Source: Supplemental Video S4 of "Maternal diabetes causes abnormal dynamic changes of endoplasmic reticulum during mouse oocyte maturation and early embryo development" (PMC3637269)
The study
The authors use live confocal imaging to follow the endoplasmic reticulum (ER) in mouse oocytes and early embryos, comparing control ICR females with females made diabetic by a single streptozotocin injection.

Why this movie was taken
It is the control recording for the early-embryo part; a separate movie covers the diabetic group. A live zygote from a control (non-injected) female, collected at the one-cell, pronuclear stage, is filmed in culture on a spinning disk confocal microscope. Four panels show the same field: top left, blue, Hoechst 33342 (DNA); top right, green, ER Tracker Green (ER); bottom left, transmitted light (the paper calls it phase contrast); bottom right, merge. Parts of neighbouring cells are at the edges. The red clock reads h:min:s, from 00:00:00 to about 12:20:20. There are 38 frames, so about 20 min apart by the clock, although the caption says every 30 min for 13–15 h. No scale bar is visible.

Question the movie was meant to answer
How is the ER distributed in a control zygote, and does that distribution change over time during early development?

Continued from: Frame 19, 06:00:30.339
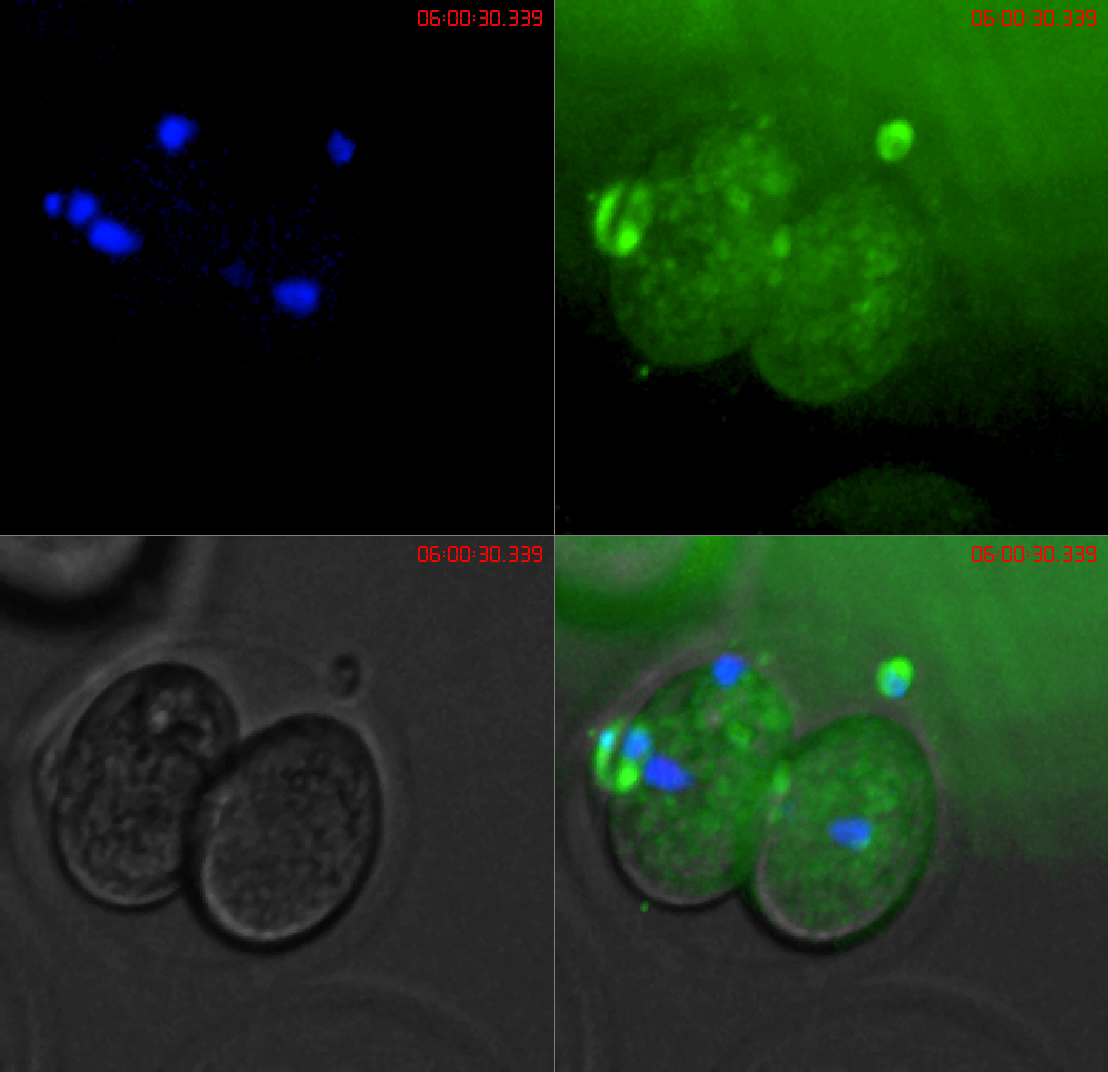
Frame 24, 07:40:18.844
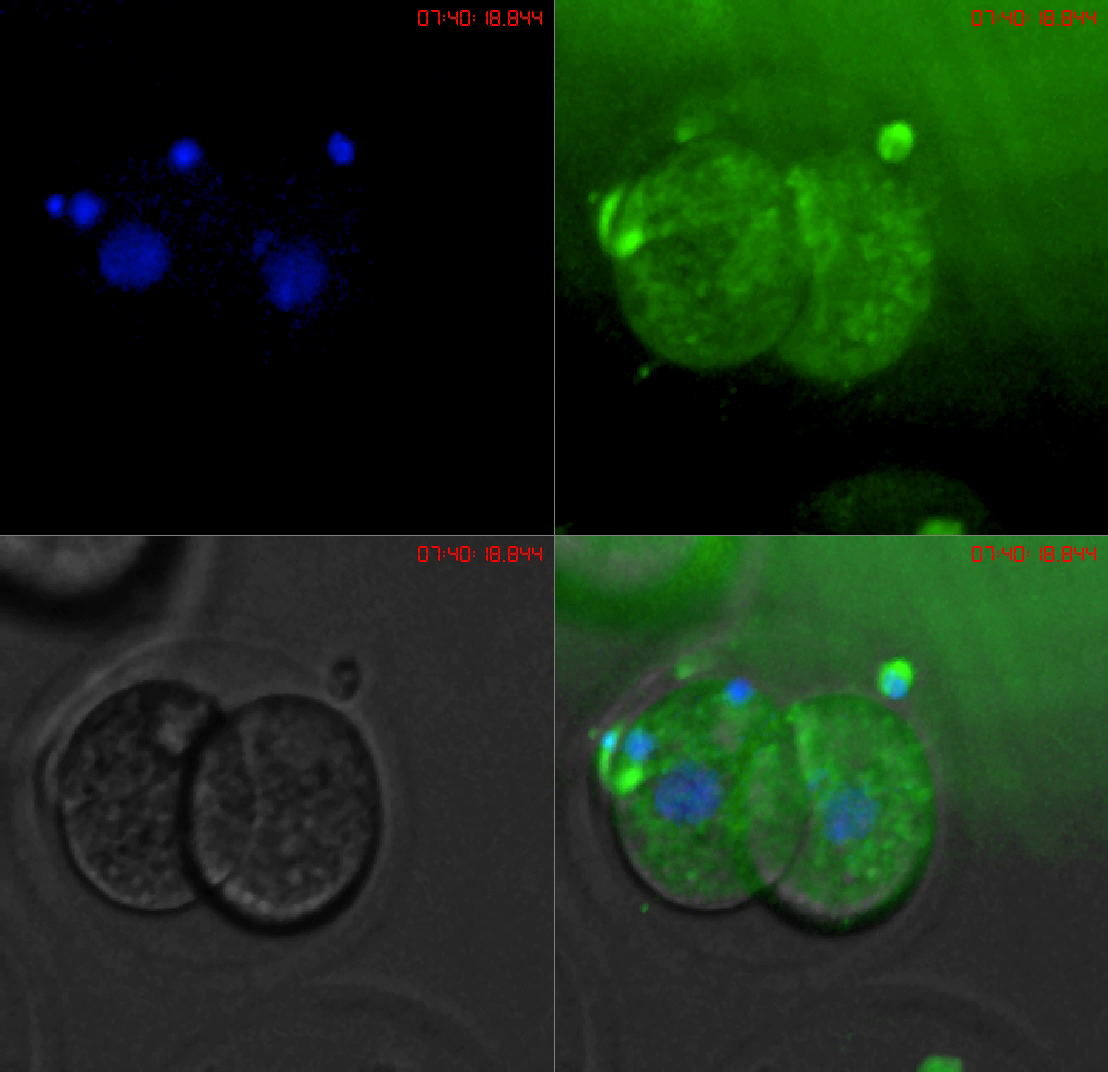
Both blastomeres have left mitosis and rebuilt interphase nuclei. The compact Hoechst masses begin rounding and dimming by 06:20 and swell quickly until about 07:00, when their diameter is about one and a half times that at 06:00; after that they grow little. This fits chromatin decondensing as new nuclear envelopes, built from ER membrane, seal and import protein. The nucleus that began near the dying polar body also shifts inward, toward its cell's centre.

The ER already leaves that nucleus as a darker zone from about 06:20, with ER Tracker about a fifth to a quarter lower than just around it. The other nucleus shows little or no such gap, probably because cytoplasm above or below it fills the view. Neither has a clear bright ring.

The faint DNA between the sets persists, now beside the nucleus of the blastomere farther from the dying polar body, and by 07:40 it looks two-lobed. Its persistence strengthens the lagging-chromosome idea and probably makes it a micronucleus, though no envelope is resolved around it.

ER Tracker brightens along the cells' contact from about 06:40, perhaps as ER or membrane near the new boundary, but overlapping cells could add to it. The blastomeres round up and overlap more in this view, probably as cleavage tension relaxes and contact grows or the pair tilts.

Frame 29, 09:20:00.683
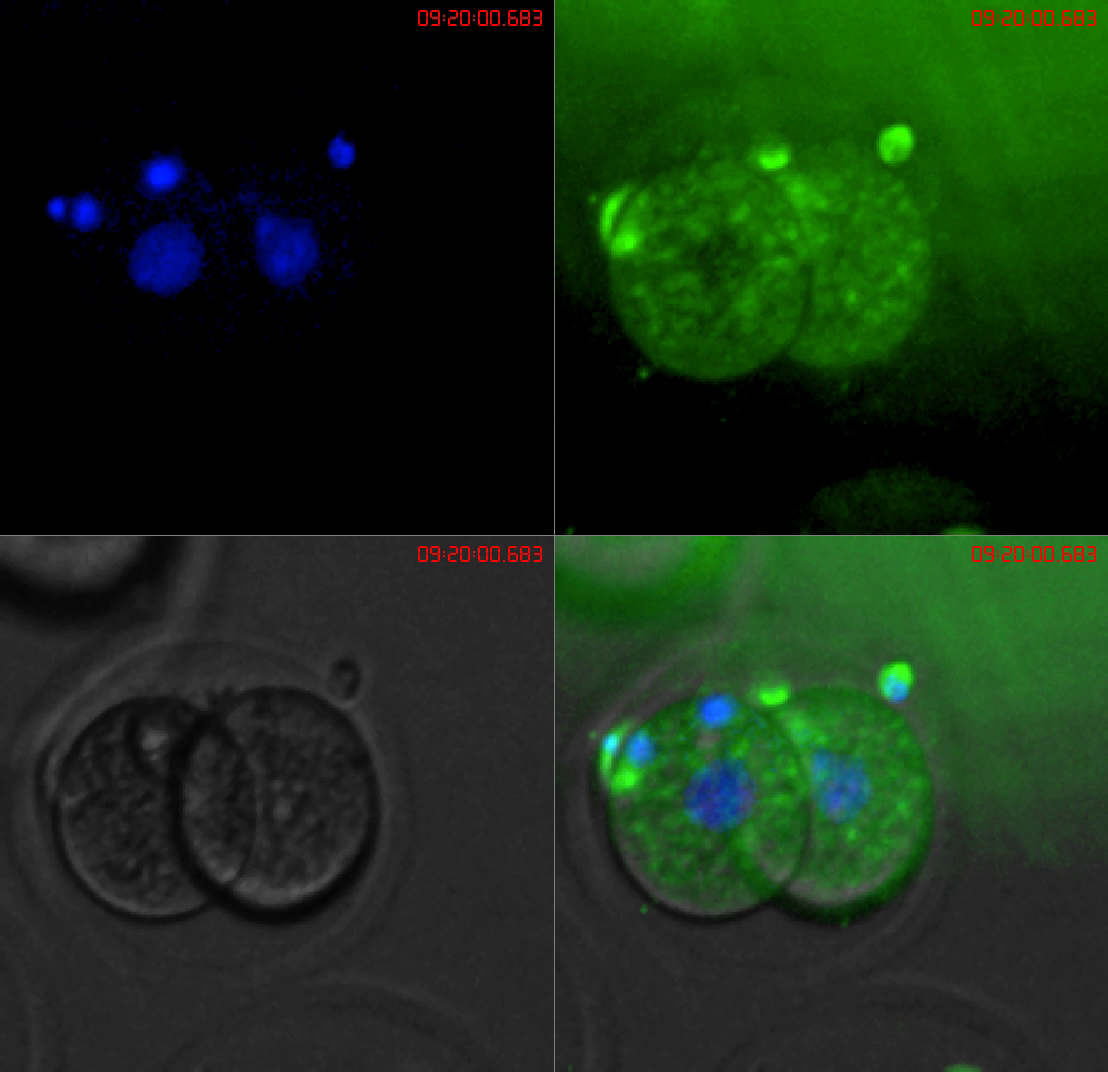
Both blastomeres are settled in interphase, and their nuclei draw closer as the one nearer the dying polar body moves to its cell's centre. They grow only by about a tenth in diameter, so decondensation is probably nearly complete. Pushing or pulling by the cytoskeleton could centre the nucleus, although slight turning of the pair could also shorten the spacing.

The faint DNA separates into two spots between 08:00 and 08:20. One abuts the other nucleus as a bulge; the second stays a short distance off, toward the cleft, and remains there to 09:20. They probably come from the same DNA left between the sets at division, as two micronuclei or as one micronucleus and a nuclear bleb, though overlap in projection could still join unrelated structures.

The ER becomes grainier, and the dark zone over the more central nucleus deepens: ER Tracker there falls to about two-fifths below its surroundings by 08:40, as expected if an ER-free nucleus comes closer to the cell's mid-plane or into better focus. No bright perinuclear ring forms. The ER-rich band along the contact fades to a patch, so overlap or tilt probably contributed to it.

An ER Tracker-bright body without obvious DNA slides over the blastomere and lodges in the cleft by 08:20. It is probably a cell fragment.

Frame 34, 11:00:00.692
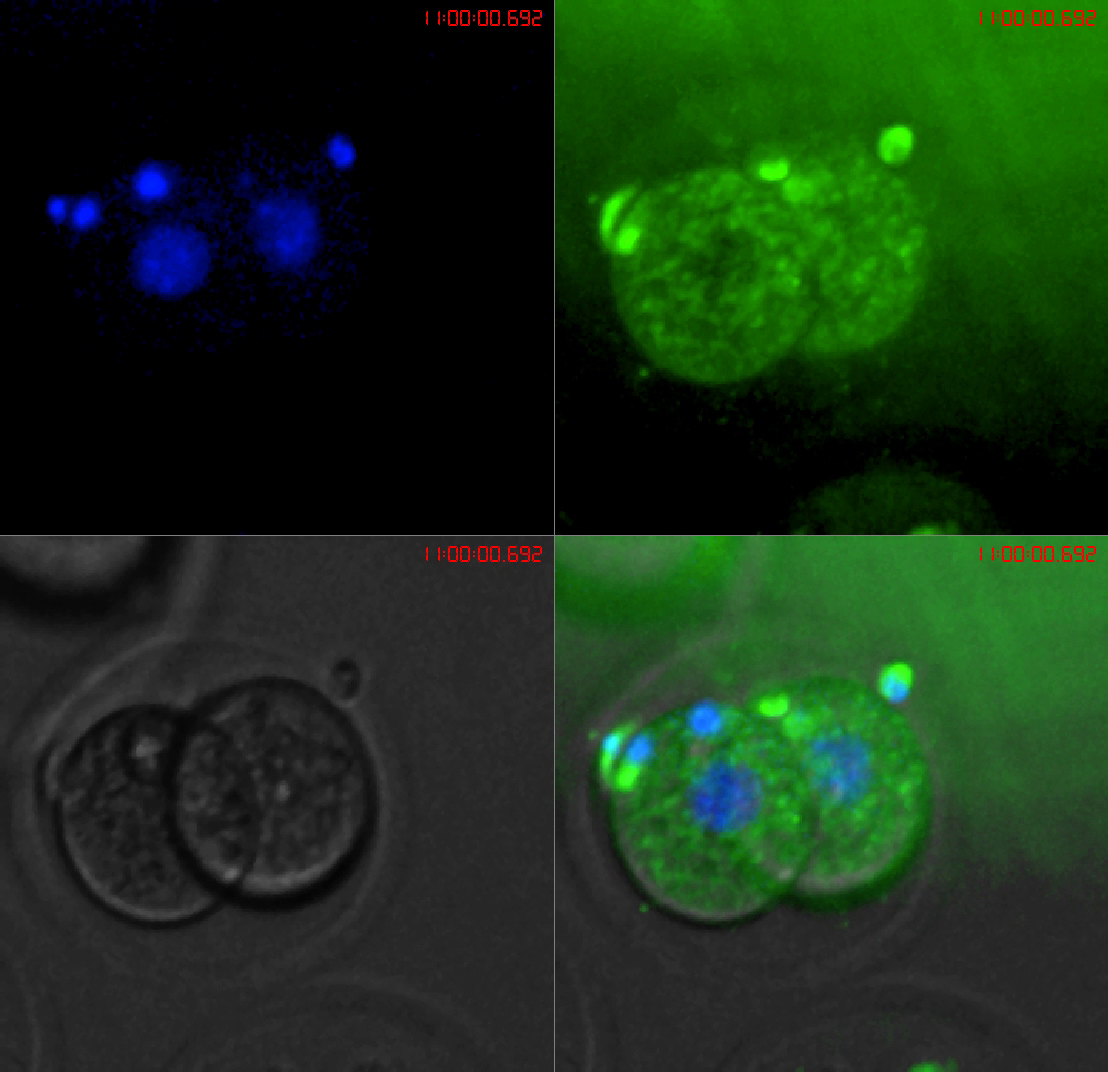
Both daughters remain in interphase, with diffuse Hoechst in rounded nuclei and no condensing chromosomes. In other mouse work the two-cell stage lasts most of a day and includes DNA replication and the major activation of the embryonic genome; neither can be read from Hoechst here. The blastomeres turn slightly relative to each other, carrying their nuclei with them. The bulge stays with its nucleus as a small brighter spot on the rim, which makes chance overlap less likely and favours an attached micronucleus or bleb.

The second faint DNA spot is sharper from 09:40 and lies over the remaining ER-bright patch near the cleft. It keeps nearly the same distance and direction from the nucleus as that nucleus moves, so it probably sits in the same blastomere as a second micronucleus. DNA in a fragment outside the cell is less likely, but the projection cannot exclude it.

The ER stays a grainy network throughout both cells, still excluded from the more central nucleus but forming no bright perinuclear ring. The probable second polar body still has compact DNA and no ER Tracker flare, so it is probably still intact.

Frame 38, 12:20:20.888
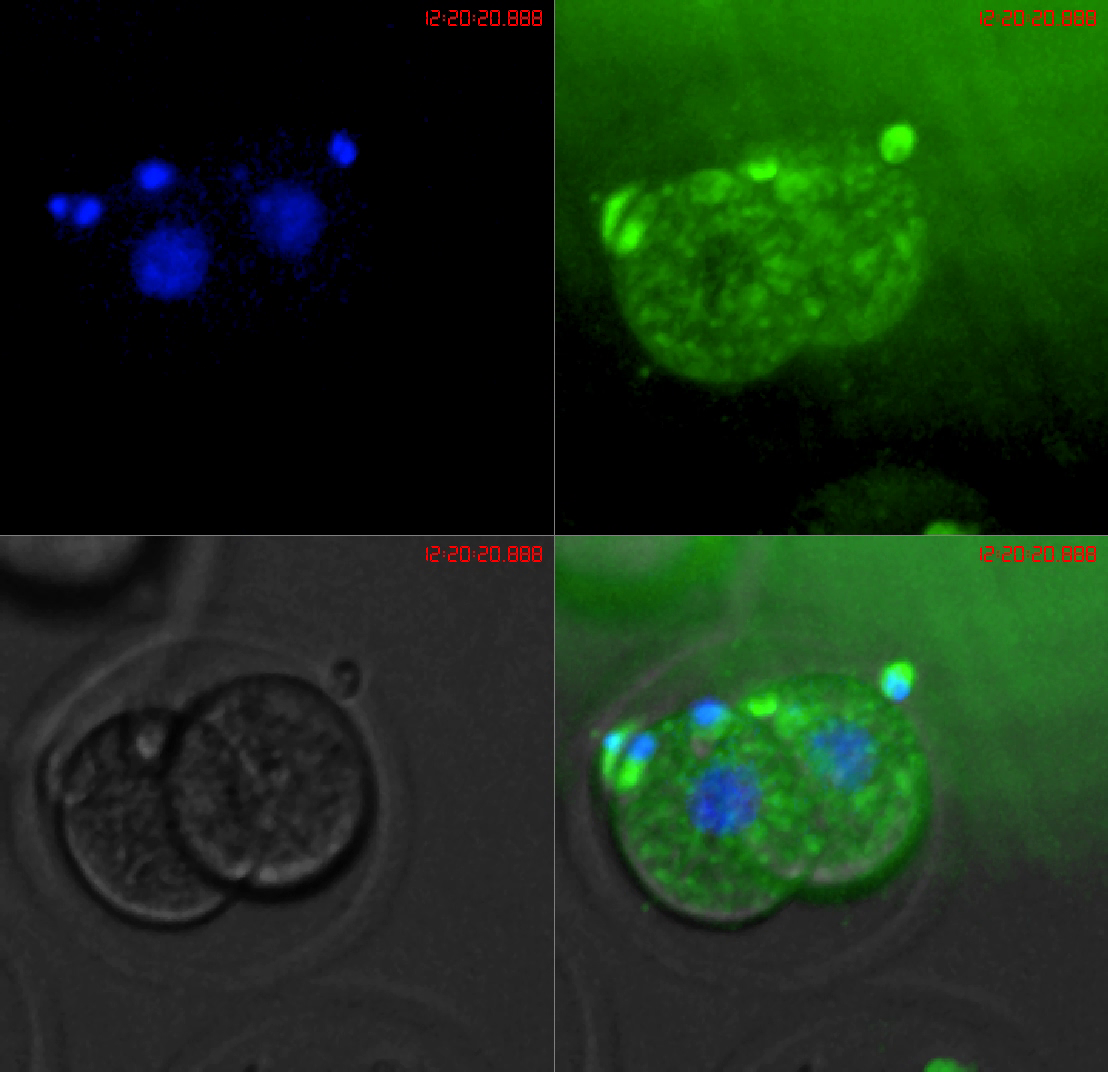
Both daughters remain in interphase at the two-cell stage, with no chromosome condensation and steady nuclear size. The bulge stays on its nucleus as a brighter rim spot, and the separate faint DNA spot keeps its place beside that nucleus, near the cleft, so missegregated DNA remains plausible but unproven.

The ER still fills both cytoplasms. Its patches stand out slightly more in the blastomere beside the dying polar body but do not grow in size, so I see no clear further clustering; the blastomeres' boundary also becomes harder to see, and a small tilt or focus shift could add contrast. The more central nucleus excludes ER without a bright surrounding ring. Over the whole recording, this control embryo therefore keeps a cytoplasm-wide ER. Its grain and its ER Tracker signal both become stronger through division and the two-cell stage, but it shows no lasting large-scale relocation.

The probable second polar body's DNA flattens into an oval by 12:20, and its modest ER Tracker signal becomes distinguishable. Compression or turning is likelier than death, since that signal has risen gradually and no sudden flare appears.

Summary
The zygote keeps its parental genomes in separate pronuclei through interphase, then gathers them together and divides, and its ER is shared out with the cytoplasm. The pronuclei lie close together at a constant spacing from 00:00 to 03:40 while a fine ER network fills the cell, with a thin cortical rim and one stable clump. The larger pronucleus condenses by 04:00 and the other by 04:20. The chromosomes gather toward one mass, with two faint pieces trailing at 04:40, and stretch into a band by 05:40 that is either a tilted metaphase plate or early anaphase. By 06:00 the zygote has cleaved into two similar-sized blastomeres with still-condensed DNA. Nuclei re-form and do most of their swelling by about 07:00, and both cells stay in interphase to 12:20.

Each daughter inherits ER throughout its cytoplasm, now patchier and brighter, while the old clump is no longer recognizable. ER is the membrane source for new nuclear envelopes, but none are resolved here. Beside the embryo, a polar body and another small body probably die by 02:40.

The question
The movie answers partly. In this control zygote the ER is spread through the cytoplasm and stays so through mitosis and into the two-cell stage, with no lasting relocation to the cortex, pronuclei or spindle (00:00, 03:20, 05:40, 09:20, 12:20). What changes is grain and brightness. The grain strengthens modestly before division and further after it. ER Tracker signal steps up by about a third between 05:40 and 06:00, too fast to read as new ER. ER is excluded from the smaller pronucleus by 03:40–04:00 and from one daughter nucleus from about 06:20, most clearly after 08:20. Haze, focus, overlapping blastomeres and possible dye accumulation limit how far grain and brightness can be read, and weak enrichment could be missed: fixed mouse zygotes show a granular ER layer around the first spindle (PMC3039677). Brief changes at division could fall between frames. One embryo cannot show what is typical or how diabetes alters it.

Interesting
First, a faint DNA spot lies between the separating sets at 06:00, becomes two-lobed by 07:40 and separates into two by 08:20: a bulge on one nucleus and a second spot that keeps its place beside that nucleus. Missegregated DNA forming micronuclei is fairly likely. In other mouse embryos imaged with a chromosome marker, micronuclei at the first mitosis went with aneuploidy at the two-cell stage (PMC6972754). The pieces that trailed at 04:40 might be the source, but they cannot be followed that far, and imaging damage could contribute. Three-dimensional imaging with histone and lamin markers, at lower light dose, would test this.

Second, the polar body with clustered DNA flares with ER Tracker by 02:40 as its DNA divides into masses, whereas the probable second polar body stays compact. They may differ in survival. I am fairly confident of the difference, less of its cause. A membrane-impermeant dye plus a caspase reporter would separate membrane failure from apoptosis.

Third, the larger, probably paternal pronucleus condenses one frame before its neighbour. The genomes may enter mitosis slightly out of step, but focus and 20-minute sampling leave low confidence. Minute-scale imaging with parent-specific chromosome labels and a lamin reporter would decide.

